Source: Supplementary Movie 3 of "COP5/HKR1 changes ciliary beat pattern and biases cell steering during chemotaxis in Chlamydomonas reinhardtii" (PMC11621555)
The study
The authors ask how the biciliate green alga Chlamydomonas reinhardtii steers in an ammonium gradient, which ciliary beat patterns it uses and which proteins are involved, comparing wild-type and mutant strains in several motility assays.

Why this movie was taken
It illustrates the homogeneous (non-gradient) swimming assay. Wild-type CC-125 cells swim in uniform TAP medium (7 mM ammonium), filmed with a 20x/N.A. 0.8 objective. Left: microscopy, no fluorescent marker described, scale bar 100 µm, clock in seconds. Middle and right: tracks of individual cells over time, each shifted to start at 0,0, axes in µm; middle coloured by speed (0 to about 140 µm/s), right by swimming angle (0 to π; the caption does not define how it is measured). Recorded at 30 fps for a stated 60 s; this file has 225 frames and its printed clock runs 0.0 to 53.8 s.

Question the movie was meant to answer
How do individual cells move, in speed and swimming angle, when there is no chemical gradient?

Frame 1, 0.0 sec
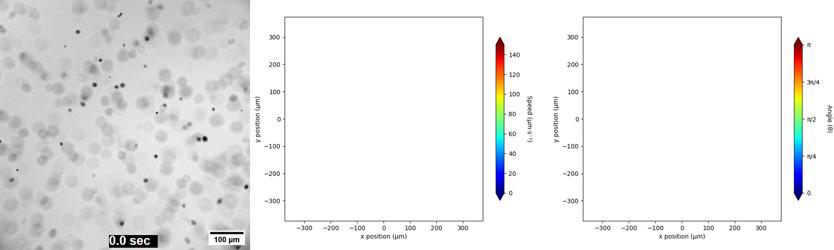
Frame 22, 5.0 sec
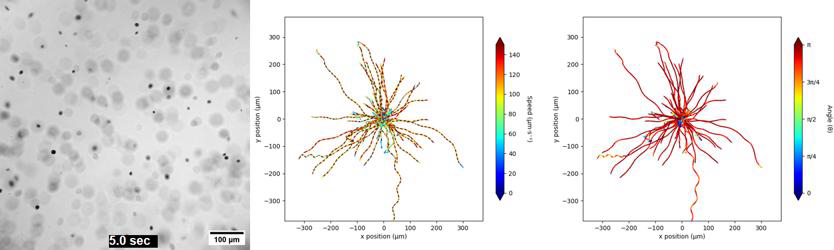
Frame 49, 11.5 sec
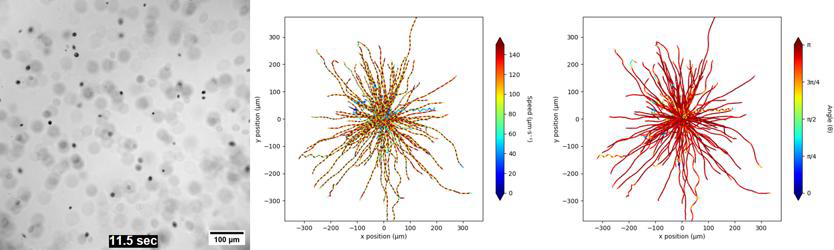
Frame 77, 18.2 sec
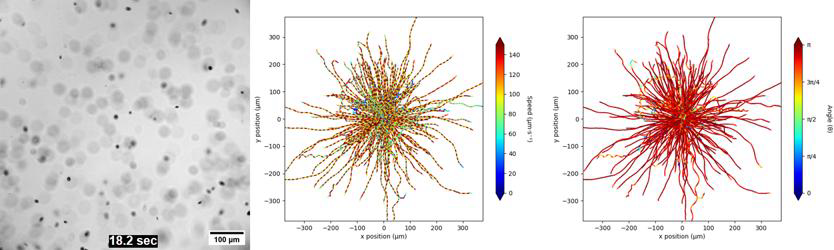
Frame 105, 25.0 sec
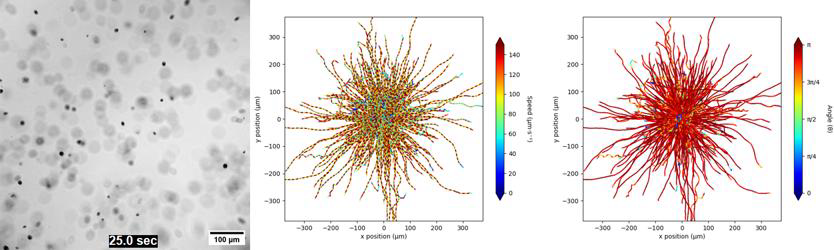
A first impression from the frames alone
A cell switches in mid-run from straight swimming to a tight zigzag at about 4 Hz. The track runs straight, then from about 3.6 s zigzags with lower angles and lower speed while its net heading holds. The notes estimate nearly 4 Hz, faster than the usual 1-2 Hz body roll. A change within one cell is more informative than a difference between cells, because size and cilium length stay the same. Inference: it could be a change of beat pattern that speeds up rotation or widens the helix, or a persistent alternation between cis and trans dominance.

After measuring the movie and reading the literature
Apparent mid-run zigzag switch is probably a tracking swap
One track that seems to show an alga changing from straight to zigzag swimming most likely joins two algae: the tracker probably left a straight swimmer as it crossed a second cell and then followed that second cell, which zigzags about 3.5 times a second.

The test that would settle this cannot be run: the movie file keeps about one image in eight, so the moment of the supposed switch is missing at full speed. What follows concerns one track.

The reader saw a cell swim straight and then break into a tight zigzag. If one cell did this, it would hint at a change of ciliary gait. The track is there: a straight run to about 3.5 s, then about three cycles of 31 um wavelength. That is 3.3-3.7 Hz, depending on whether the stated frame rate or the printed clock is used. A wavy track measured the same way gives about 2 Hz, near the published 1-2 Hz roll. But the heading does not hold: the track turns where the zigzag begins, and net speed drops by about a third.

Matching the track to the raw images gave one clear location, with the plot upside down relative to the image. The track starts on a sharp cell, A, moving up and left. A second, out-of-focus cell, B, moves left. They come within 3.5 px at raw frame 15, where the track bends, and at frame 16 two bodies are 11 px apart. The upper lies near A's extrapolated path and the lower near B's (misses 3.6 and 2.0 px); the opposite pairing misses by 9.1 and 13.2 px. Smooth path fits agree, and without a swap both cells must turn sharply at once, by 42 and 54 degrees. The track follows the lower body.

Not everything supports this. Focus does not separate the two pairings, B had made a 49-degree turn earlier, and about a fifth of ordinary links miss by over 9 px. I put a tracker swap at about 85%. A real change at the encounter stays possible at about 12%.

Under the swap, the zigzag belongs to B, which is sharp and well separated in raw 17 and 18, so it is probably real swimming; its cause is untested. In the 30-fps gradient movie 0 of 1258 motile tracks showed such a fast, wide zigzag, although an injected one was found in 1110 of 1258; optics and conditions differ. The low swimming-angle colour is amplified by the metric's 0.133 s arms.

The paper does not mention this track, helical motion or swaps in the passages searched, and Figs 3-6 plot other quantities. Identity switching by such trackers is known (abstract). The within-cell gait change is not supported; the case is best filed as a probable tracking artefact.

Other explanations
1) A kept its identity and changed course and gait at the encounter, by contact or coincidence: about 12%. For: the focus test does not exclude it (A's width fit is slightly better this way), cells here can turn sharply, and turning at contact is physically possible. Against: both position tests and two simultaneous sharp turns. 2) The zigzag is the tracker hopping between bodies: about 3%. Against: in raw 17 and 18 the followed cell is a sharp spot with the nearest other detection about 17-18 px (about 50 um) away, while the zigzag is about 11 um. At raw 19 another spot is about 10 px (about 28 um) away, at the track's end (distances from a check positions). Sampled once per cycle, so not fully excluded. 3) Cis/trans dominance or beat-mode change: cilia and eyespot are not resolved, so untestable; it matters only under rival 1. The low angle colour is partly a metric effect: the angle uses points 0.133 s either side, about half a zigzag cycle.

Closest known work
Nearest opened: PMC7617974: Chlamydomonas rolls at 1-2 Hz on helices; model helix pitch about 95 and radius about 5.9 um. Same: helical-looking track, similar radius. Different: this wave is shorter (31 um) and faster (3.3-3.7 Hz). What is left as new is one cell with a fast tight zigzag over about three cycles, not a within-cell switch. PMC7616080 (opened): ptx1 switches in-phase/antiphase beating, in cells held on pipettes; no comparable free-swimming track in the passages read. PMC7006616 (opened): automated Chlamydomonas tracking; no match for swap, crossing, linking or helical. PMC12656555 (abstract only): says TrackMate and similar trackers show frequent identity switches with fast, similar cells; same error class, different sample.

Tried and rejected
First overlay used the wrong y direction and no cell lay under it (a check picture); the corrected, flipped overlay fits. My earlier claim that focus supports the swap did not survive a fit and is now called inconclusive. Raw frames come about once per zigzag cycle, so the oscillation cannot be checked in raw images. The 4x movie differs in optics, gradient and speed (median 69 um/s), so its zero only roughly bounds fast zigzag.

